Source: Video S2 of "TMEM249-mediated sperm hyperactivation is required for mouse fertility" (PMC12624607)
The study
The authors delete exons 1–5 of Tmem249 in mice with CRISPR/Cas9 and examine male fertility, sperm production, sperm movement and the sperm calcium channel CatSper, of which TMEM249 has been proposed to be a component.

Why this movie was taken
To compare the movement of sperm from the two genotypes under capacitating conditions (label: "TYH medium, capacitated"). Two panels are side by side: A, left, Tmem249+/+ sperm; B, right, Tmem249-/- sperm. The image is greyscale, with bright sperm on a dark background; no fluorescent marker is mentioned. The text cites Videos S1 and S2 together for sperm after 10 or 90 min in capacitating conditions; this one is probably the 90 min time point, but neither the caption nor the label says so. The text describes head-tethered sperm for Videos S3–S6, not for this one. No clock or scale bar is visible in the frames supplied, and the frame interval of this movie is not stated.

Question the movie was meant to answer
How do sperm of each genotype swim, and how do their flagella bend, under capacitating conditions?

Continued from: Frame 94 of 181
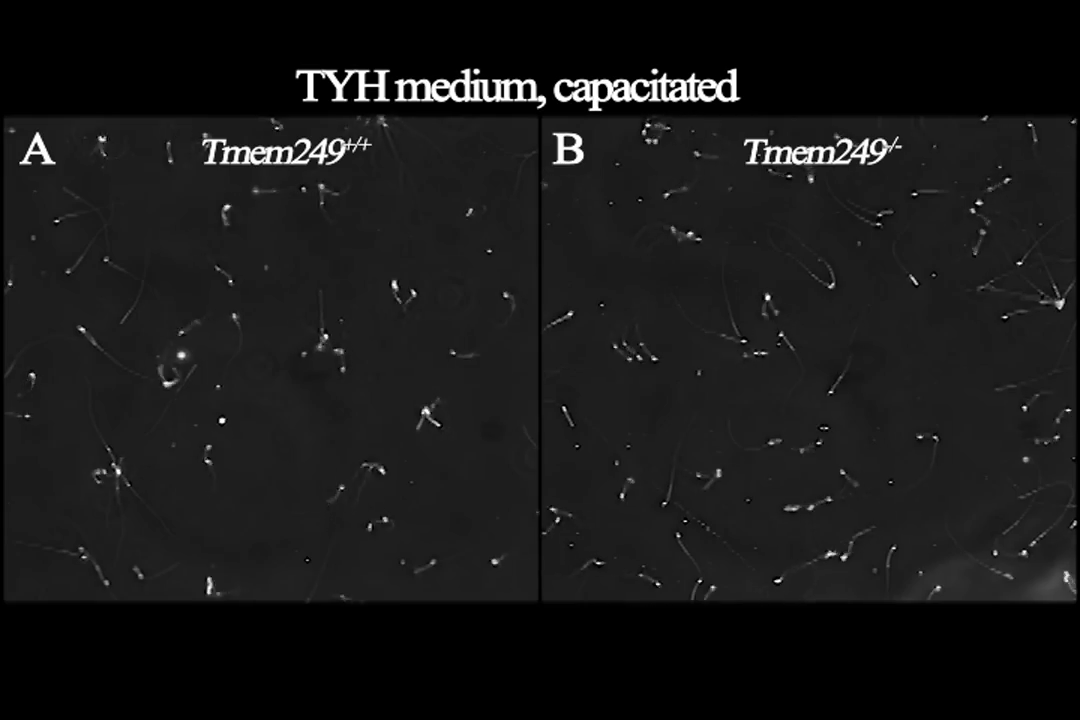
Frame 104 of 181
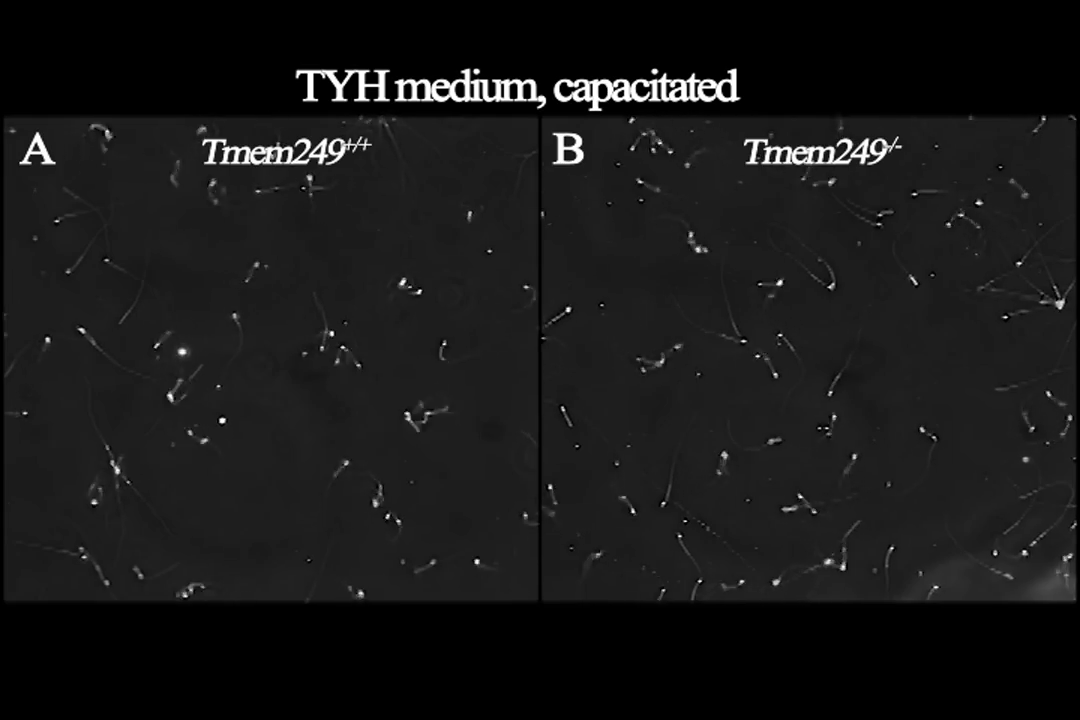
Wild-type dyneins still produce deep bends that close and reopen in the same cells. Right of the central long tail, the sperm that ended as a wide V curls into a C, compacts, then flattens into a shallow crosswise bend, with almost no net travel. The one hooked beside the tail's base arches and pulls clear, so it was not fixed there, and then lies against a neighbour in an inverted V that probably belongs to both. Repeated release of bends argues against rigid, damaged flagella and fits calcium-supported hyperactivation. The many-limbed figure farther right spreads into poorly aligned limbs, probably overlapping cells, so I would not count it as one deep bend.

In the knockout, an upper-left sperm and a mid-field cell both turn by about 60° in the direction they have kept until now, which is the next stretch of their circles. Each brief hook or crosswise swing is a small change of outline on that smooth path and not a change of course. Flagella without TMEM249 therefore bend well enough to swim; what they seem to lack is the switching between bend states that re-aims a wild-type cell.

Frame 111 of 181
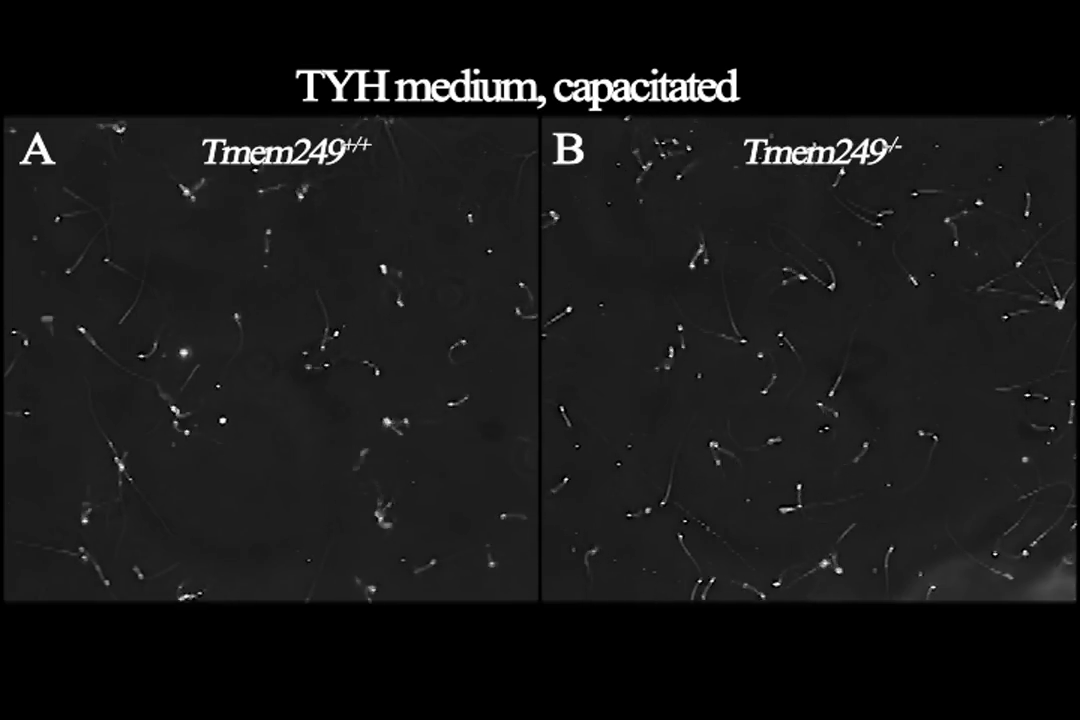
Wild-type sperm keep re-aiming themselves. The two that overlapped beside the central tail's base now part: one swings from upright to crosswise close to that base, while the other moves away, straightens, then arches. Stronger single-cell evidence lies above them, where one sperm flattens crosswise, curls into a hook and swings upright with little net travel, consistent with large, unequal dynein bends. The many-limbed figure also releases one cell, confirming overlap; the V left behind changes shape almost in place. Beneath the label, two sperm converge, so their new V is not a deep bend.

In the knockout, many sperm are closing a second circle almost on top of the first. The mid-field cell near the long curved tail arcs round beside it, as it did a lap before. Each circle's centre shifts little compared with its width, so these cells hold station while beating continuously. The repeated lap makes chance collisions or transient drag unlikely causes, because both would differ from lap to lap. A fixed beat bias in a non-rolling cell remains the simplest account, and reduced CatSper calcium entry a plausible origin.

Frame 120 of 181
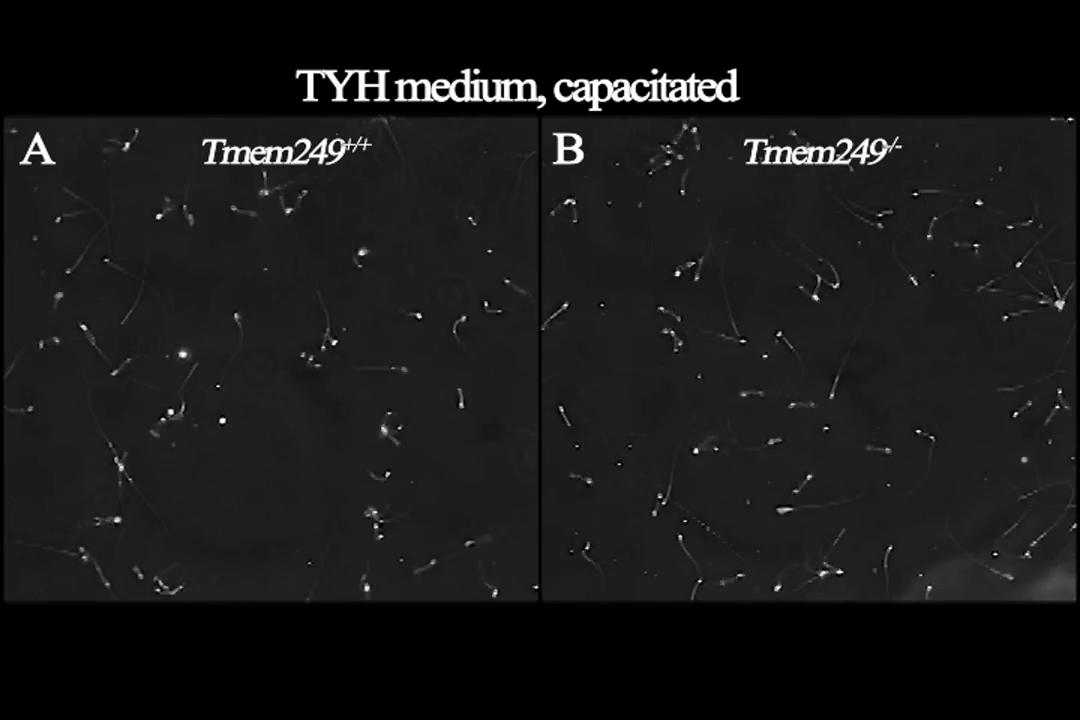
Wild-type sperm keep re-aiming themselves by forming and releasing deep bends while making little progress. Below the label, one sperm goes from upright to hooked, folds into an inverted U, reopens and ends crosswise, having shifted only slightly. Farther toward the middle, another repeatedly hooks and straightens as it drifts slowly, so adhesion is not holding it. Both fit large, unequal dynein-driven bends supported by CatSper calcium entry. The V left of the label separates into two cells, confirming overlap. One wild-type sperm behaves differently: it straightens, exposes a long tail and advances, either because its beat has become shallower or because it has rolled so that its bends are seen edge-on.

In the knockout, most sperm begin a third circle, turning as evenly as before and with compact, paired outlines. The cell near the left edge has come back into the field on the inner side of its circle, again with two splayed limbs; this posture recurs at the same stage of its lap, so it is part of the circular path. A wild-type cell that rolls can cancel its own one-sided beat and run straight. No knockout cell that stays clear of its neighbours does so here.

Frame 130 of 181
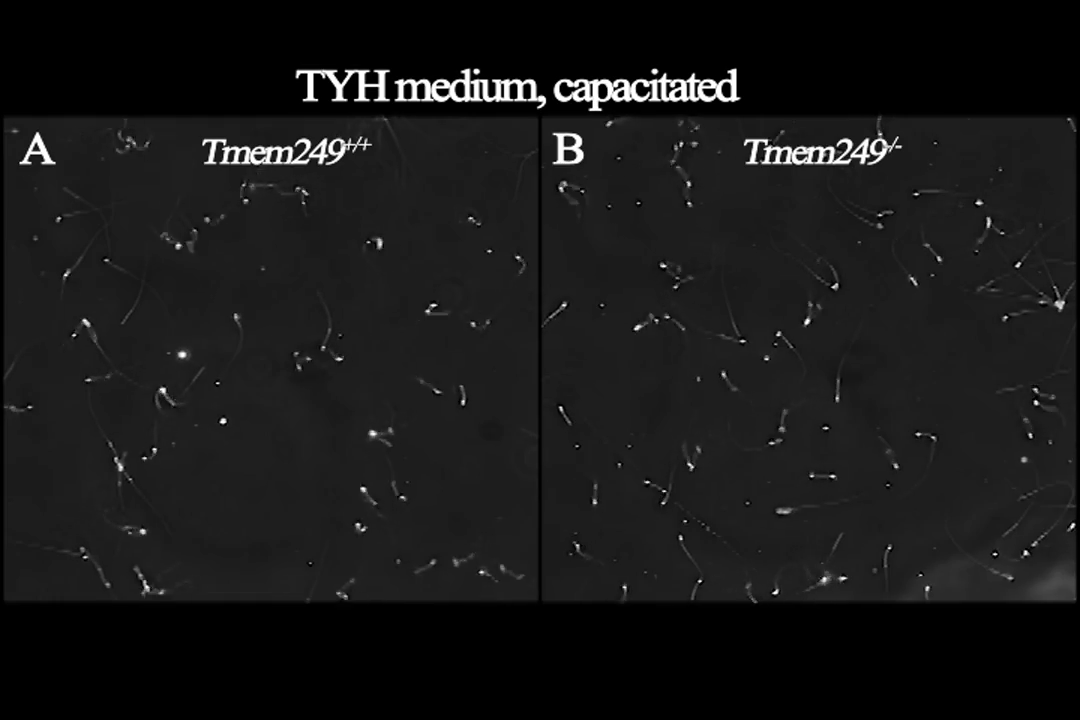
Wild-type sperm keep switching between compact, deeply bent shapes and more open ones. Right of the central long tail, one well-separated sperm curls, opens into a cane-like hook that exposes its long tail, curls again, flattens crosswise and hooks once more, with little net travel. The sperm that had straightened now bends into a V, slants, arches and straightens again while drifting slowly onward. Its straight run was therefore temporary, whether from a shallower beat or a roll. Beside the bright round body, a neighbour leaves and the remaining sperm sweeps from a hook to a wide U around an almost fixed head, so adhesion may explain its lack of travel but not its deep beat.

In the knockout, two neighbouring mid-field sperm and one below them turn smoothly with narrow outlines, each along its own circle. The left-edge cell brings its two limbs together as it rounds the far side of its circle; it still beats on the same curved course. Sperm turning clockwise and counterclockwise remain side by side, which would fit non-rolling cells resting on opposite faces of the head, as described for wild-type mouse sperm that do not roll (PMC4354980). The head faces cannot be read here.

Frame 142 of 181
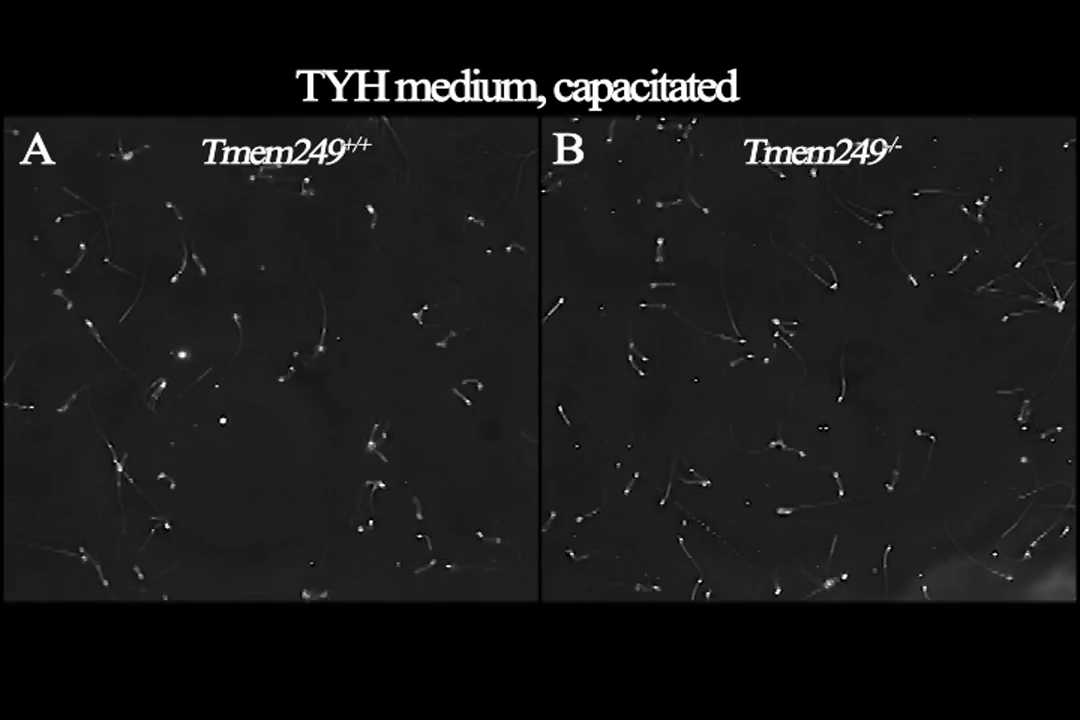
Wild-type dyneins keep forming and releasing deep bends. Right of the central tail, the well-separated sperm opens its hook into an upright shape, folds into a narrow inverted V, hooks, then straightens with little net travel. Beside the bright round body, another goes from a wide curl that exposes its tail to a compact fold around an almost fixed head. The tangle below and left of the label separates into elongated cells, so its complex shape reflected overlap, and these cells are not uniformly deeply bent.

In the knockout, the upper-left T resolves into an upright cell and a crosswise one, two circling sperm whose paths cross. The left-edge cell crosses out of the field for the third time, one lap after its previous exit, so it is neither stuck nor escaping. Another cell below mid-field splays into a broad V as it goes round. Bends in knockout sperm can therefore look wide in a single image without altering the course, and bend shape is a poorer guide to genotype than path. A wild-type cell that makes a bend of this kind often leaves on a new heading.

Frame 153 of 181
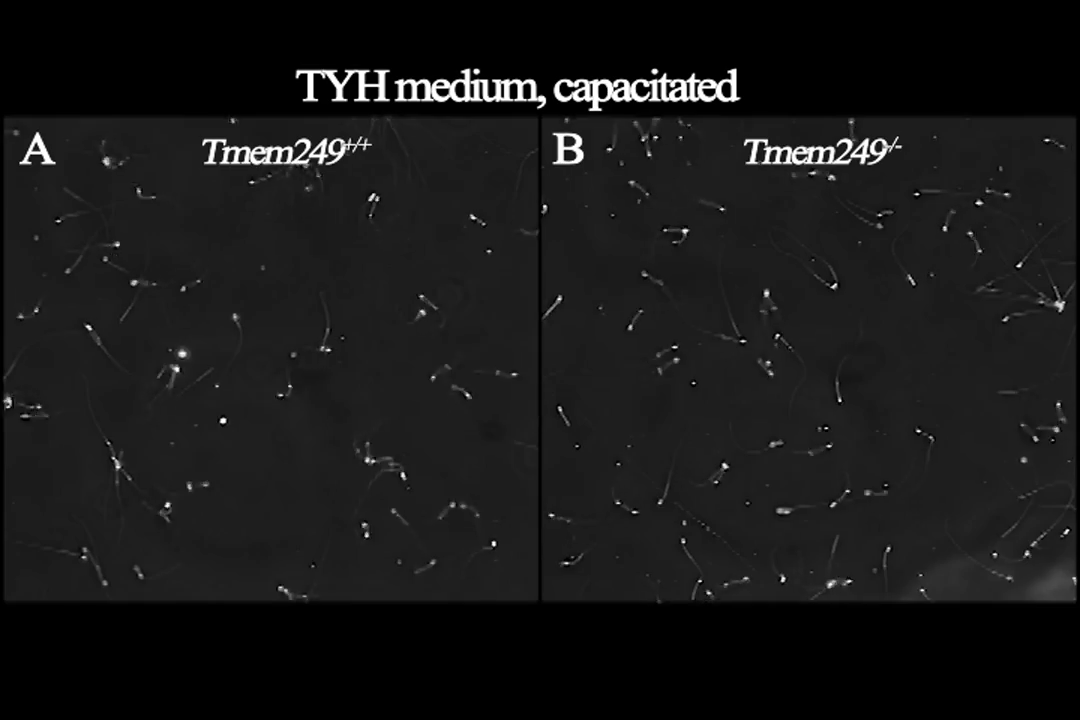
Wild-type sperm keep forming and releasing deep bends, and one apparently anchored cell shows that its beat can also move it. The sperm beside the bright round body opens from a fold into a hook and then a loop around a nearly fixed head, straightens, and shifts toward that body as it folds again. Any adhesion was therefore temporary. Below the central tail, another alternates between a U or hook and a straighter slant almost in place. The new tangle at lower mid-field forms as one sperm swims into a cell with wide-sweeping limbs, so it is overlap.

In the knockout, the upper-left and mid-field sperm that change between upright and crosswise are again following their circles, by about 60° in ten frames. Most are far into a third lap; a slower cell lower in the field is only now finishing its second, yet its circle is no less regular. Beat rate may therefore vary between knockout cells while the one-sided bias persists in each. Drag near the glass could add to the curvature, but it would act on wild-type cells as well, and calcium remains unmeasured.

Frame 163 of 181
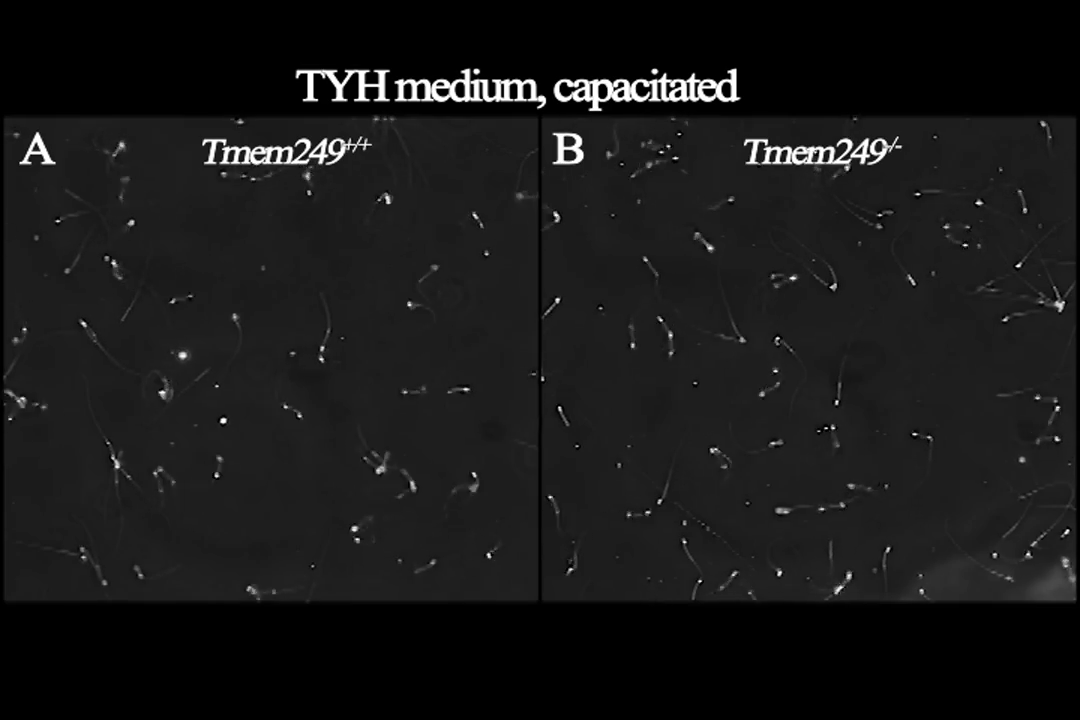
Wild-type sperm keep alternating large bends with recovery, so their dynein force is spent mainly on re-aiming. Below the central tail, one well-separated sperm goes from a hook to a straight slant, curls, straightens upright, forms a C, then flattens again, with little net travel. Left of that tail, another swings between crosswise and upright, briefly curving into a C. The sperm beside the bright round body changes from a fan to a curl, then a crescent and a loop, shifting slightly away. These repeated releases fit CatSper-supported hyperactivation. The lower tangle partly opens into two cells, supporting overlap there.

In the knockout, several sperm close a third circle, and the rest are approaching it. The upper-left sperm that tilts gradually and the neighbouring pair below it that separates are all on such laps, and the pair had met only because their circles overlap. A cell below mid-field that folds and hooks is different: it is caught among still tails and stays with them, so its outline is no measure of a free beat. Swimming without TMEM249 is thus sustained and regular but goes nowhere, as expected of a cell that cannot roll to correct a biased beat; CatSper calcium entry remains unmeasured.

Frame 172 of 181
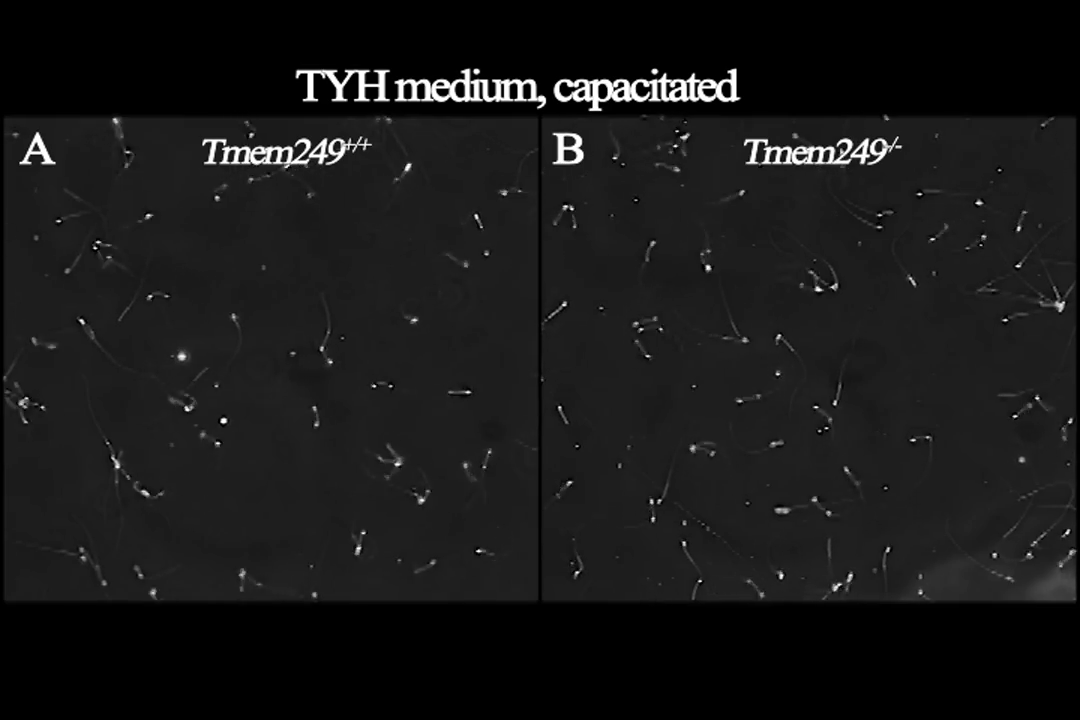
Wild-type sperm keep forming and releasing deep bends. Below the central tail, the well-separated sperm goes from slanted to arched, hooks, swings crosswise, curls again and straightens upright, with only modest travel. Under the label, another opens its compact fold into a straight slant. Such rapid exchange of shapes fits large, unequal dynein bends, probably supported by CatSper. The central long-tailed sperm, by contrast, flicks only its front end sideways while most of its tail holds still. It is probably stuck or weakly powered along the tail, so its small swing is not evidence of hyperactivation.

In the knockout, most cells have now been round about three times without changing side. The upper-left sperm and another below mid-field add further smooth arcs, and the nearby pair converges again where their circles cross, so its bracket shape is overlap. The left-edge cell is back in the field with the same splayed limbs that it showed one lap earlier. The axoneme without TMEM249 is therefore neither weak nor rigid; it repeats nearly the same biased beat, and seems unable to break out of it.

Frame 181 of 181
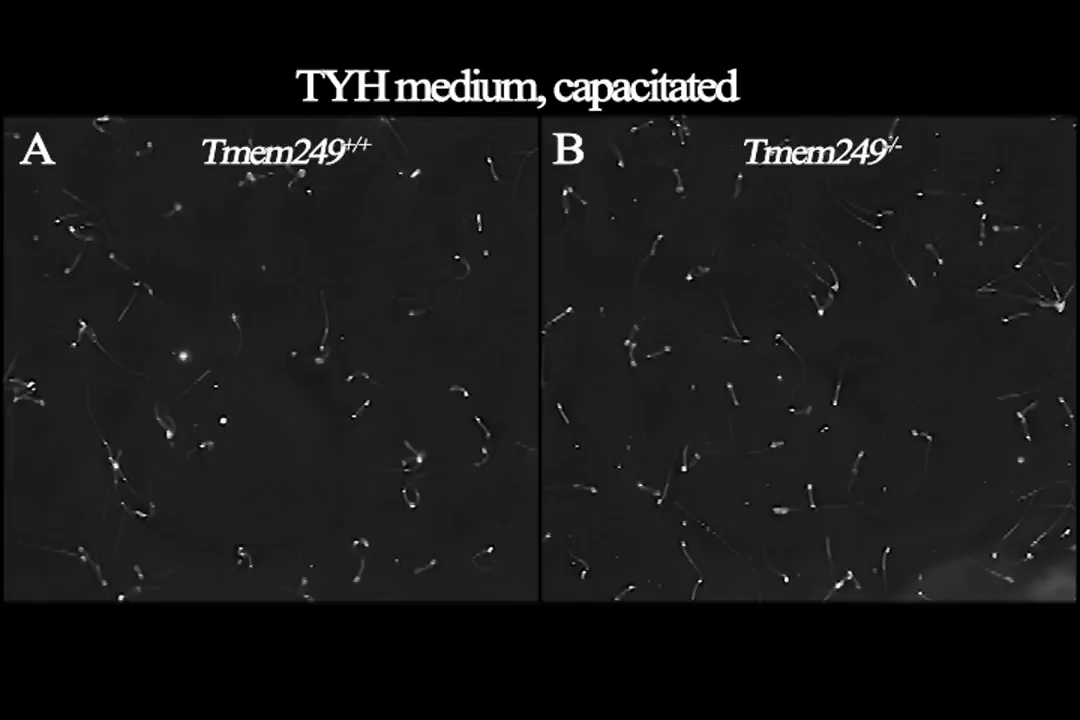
Wild-type sperm end the movie still making and releasing deep bends. Below the central tail, one goes from upright to hooked, crosswise and steep while drifting away from the round body. Its neighbour arches, flattens and arches again while drifting the opposite way, so neither is anchored. The sperm beside the round body cycles through fan, fold and loop as its head moves away. Large, unequal dynein bends, probably supported by CatSper calcium entry, fit this erratic course.

In the knockout, a sperm below mid-field tilts smoothly through upright, and the left-edge cell rounds the inner side of its circle with its two limbs splayed. Both are still turning the way they always have.

Overall, the axoneme works without TMEM249 and drives cells along their paths about as fast as in wild type, but most free-swimming knockout sperm circle in place, about three laps in the whole movie. Wild-type sperm wander on irregular paths. That points to a beat with a fixed bias in cells that do not roll, and to a failure to enter hyperactivation. Deciding the second needs per-cell bend measurements, and showing channel loss needs calcium or current recordings.

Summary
Mouse sperm swim because axonemal dyneins slide microtubule doublets and turn that sliding into travelling flagellar bends. In other work, capacitation opens CatSper in the principal piece, and the calcium entry makes the bends deeper and more one-sided (hyperactivation). Times here are frame numbers, because the interval is unknown.

Both genotypes were already motile by frame 13 and moved along their paths at similar speed. Wild-type sperm repeatedly hooked, folded and reopened (frames 23–181), switching turning direction and wandering on irregular paths; drifting cells did this too, so adhesion could not explain it all. Some made a single loop or a straight run.

Most free-swimming knockout sperm circled. They turned to one side from the start, closed a first circle at about frames 45–65, and completed about three by frame 181, on nearly the same spot. One lap took about 57 frames, and the circle was about half as wide as a still sperm is long. About 20 cells did this, some clockwise and some counterclockwise. Their narrow V outlines are probably beat positions superimposed in one image. Both fields also kept long-tailed, nearly still cells, and several complex shapes proved to be overlapping sperm.

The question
The movie answers how the cells swim, and only partly how they bend. Wild-type sperm make large, changing bends with erratic turning, as expected of hyperactivation. Knockout sperm swim persistent small circles: about three quarters of their long tracks turned one way throughout, against about one in ten for wild type. Over 60 frames a knockout cell ended about 14% of its path length from its start, a wild-type cell about 38%. In the paper's companion movie labelled uncapacitated, wild-type sperm swim nearly straight (98%), while most moving knockout sperm already circle. The wild type therefore looks different under capacitating conditions, whereas the knockout keeps circling. Circling fits a constant beat bias in cells that do not roll; Tmem249-null sperm in independent work swim this way, fail to hyperactivate and lack CatSper current (PMC10055175). Here, rolling, calcium and CatSper current are not measured. Outline shapes of moving cells overlap between genotypes, so shallower knockout bends are not shown, and blur and faint principal pieces prevent reliable bend angles or beat frequencies.

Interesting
First, knockout sperm circle in both directions, and nearly all cells that can be followed cleanly keep their own. In wild-type mouse sperm that do not roll, the circling direction follows which face of the head is up (PMC4354980), so each knockout cell probably lies on one face throughout. The circling is clear; the cause is inferred, and that study found rolling only slightly slowed without added calcium. Resolving head orientation, and adding calcium by ionophore, would test whether CatSper calcium is needed to roll.

Second, one wild-type sperm straightens and advances at frame 120, then bends and turns again by frame 130. It may switch between progressive and hyperactivated modes as calcium changes, or it may simply roll. I am moderately sure of the change but not its cause. High-speed three-dimensional tracking with a calcium dye would separate these.

Third, the wild-type cluster beneath the header moves out of the field between frames 1 and 142, while the nearby round body and the knockout cluster barely move. Beating members may propel it, or local flow may carry it. The movement is clear, the mechanism uncertain. Inert beads and dynein inhibition would help distinguish them.

